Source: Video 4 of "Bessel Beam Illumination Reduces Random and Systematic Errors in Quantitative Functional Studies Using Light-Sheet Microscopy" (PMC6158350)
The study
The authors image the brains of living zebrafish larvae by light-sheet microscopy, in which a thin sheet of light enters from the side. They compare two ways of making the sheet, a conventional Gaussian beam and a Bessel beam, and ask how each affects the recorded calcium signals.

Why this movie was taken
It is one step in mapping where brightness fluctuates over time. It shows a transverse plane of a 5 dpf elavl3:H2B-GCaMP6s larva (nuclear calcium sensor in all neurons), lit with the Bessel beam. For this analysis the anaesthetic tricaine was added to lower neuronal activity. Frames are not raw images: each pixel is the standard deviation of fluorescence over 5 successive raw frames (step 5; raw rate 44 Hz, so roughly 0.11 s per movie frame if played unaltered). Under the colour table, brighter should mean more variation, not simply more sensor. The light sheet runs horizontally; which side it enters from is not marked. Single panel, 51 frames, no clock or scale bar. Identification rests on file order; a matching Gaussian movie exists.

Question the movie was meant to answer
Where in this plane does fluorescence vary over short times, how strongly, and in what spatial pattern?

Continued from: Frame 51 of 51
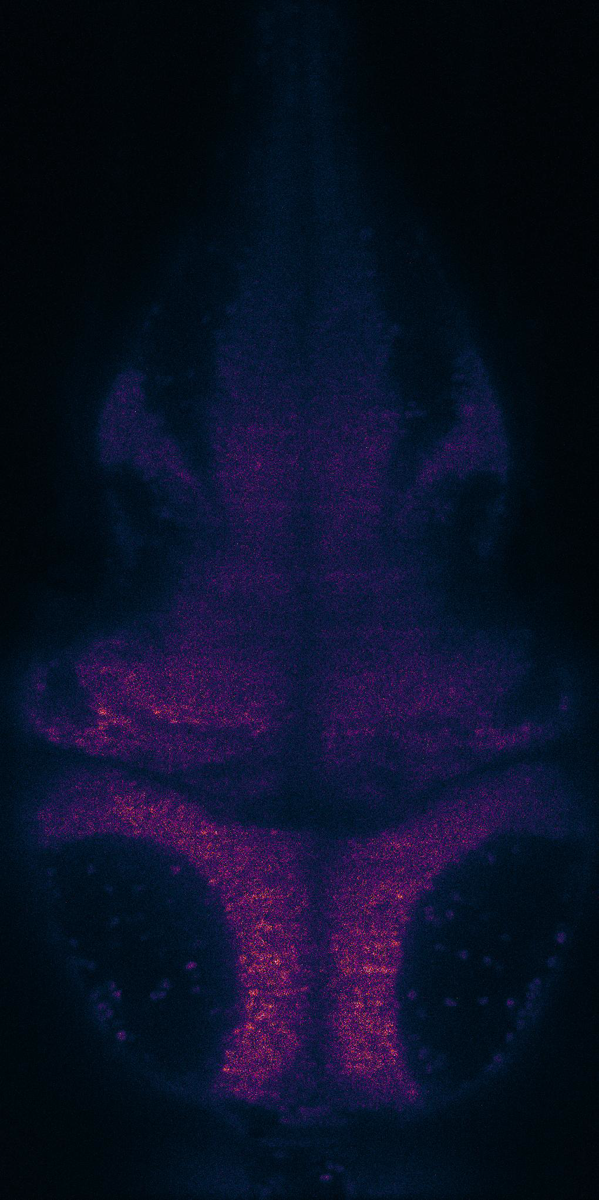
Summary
In this larval brain under tricaine, nuclear GCaMP6s fluorescence still varies. Tricaine may not silence the tectum: in 4-day larvae with this sensor it was mostly unaffected (PMC11458748). Throughout about 5.8 s, if played unaltered, variation is strongest in the packed periventricular neurons of both tecta, intermediate in the cerebellum, weaker in the hindbrain and low in the nucleus-poor neuropil. It tracks the square root of mean brightness in the raw recording of this plane, as photon noise would.

Three light disturbances are superimposed. At about 0.1–0.3 s one dark band, 5–10% deep, sweeps from hindbrain to anterior tectum. Light over the whole plane also changes at once by about 2–5%, as near 2.8, 3.8, 4.1 and 4.5 s. Finally, narrow bands drift forward through the middle of both tecta. At least six small bodies move forward along the outer edge of one tectum, probably blood cells in a vessel, and rows and an isolated neuropil neuron vary as they come level. Changes of 0.1–0.2 s suit fluctuating illumination better than slow nuclear calcium. The brain does not shift measurably in this plane; some residual firing remains possible.

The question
Largely answered with the companion recordings. Where and in what pattern: variation follows nuclear brightness (frames 1, 12, 27, 41, 51), with transient bands along the light-sheet axis, roughly a nucleus or two thick, often matched across the midline (frames 3, 34, 45, 47). The cerebellum varies more on its brighter side. How strongly: over five raw frames the standard deviation is about 3% of mean brightness in the tecta, 4% in the cerebellum and hindbrain and 6% in the dim neuropil, much of it probably noise. Narrow tectal bands change rows by only a few percent, but the isolated neuron by 40–80%. The matching Gaussian recording shows tectal row flicker about 2.5 times larger. Standard deviation hides whether cells brightened or dimmed, and drops during a steady plateau (frames 38, 48, 51).

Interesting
1. Slanted streaks at one tectum's outer edge (frames 3, 4, 27, 28, 47) are bodies moving forward in the raw recording. Rows in the tecta change level with them more than chance allows, and the effect is clearer in the Gaussian recording. Confidence that they are blood cells disturbing the light is high but not complete; several bands have no visible body. Image labelled erythrocytes with the sensor and reverse the illumination side.

2. The narrow hindbrain rows near the recurring spot fluctuate at about 2.5 per second on both sides in the raw recording, compatible with a slowed heartbeat (about 3 per second in untreated larvae, PMC11413934). Tectal bands show no sharp rhythm: bodies pass at irregular intervals of about 0.3–1.9 s. Confidence is moderate. Record the heartbeat simultaneously, test phase locking, then briefly stop the heart.

3. The isolated neuropil neuron brightens in all six passages as the body comes level (frames 4, 11, 18, 28, 45, 47), but also at other times (frames 14–15, 24, 35, 37, 50). Redirected light is likely; its own activity is not excluded in the others. Compare it with a calcium-insensitive nuclear marker: flicker in both would indicate light, whereas a sensor-only change would suggest calcium.

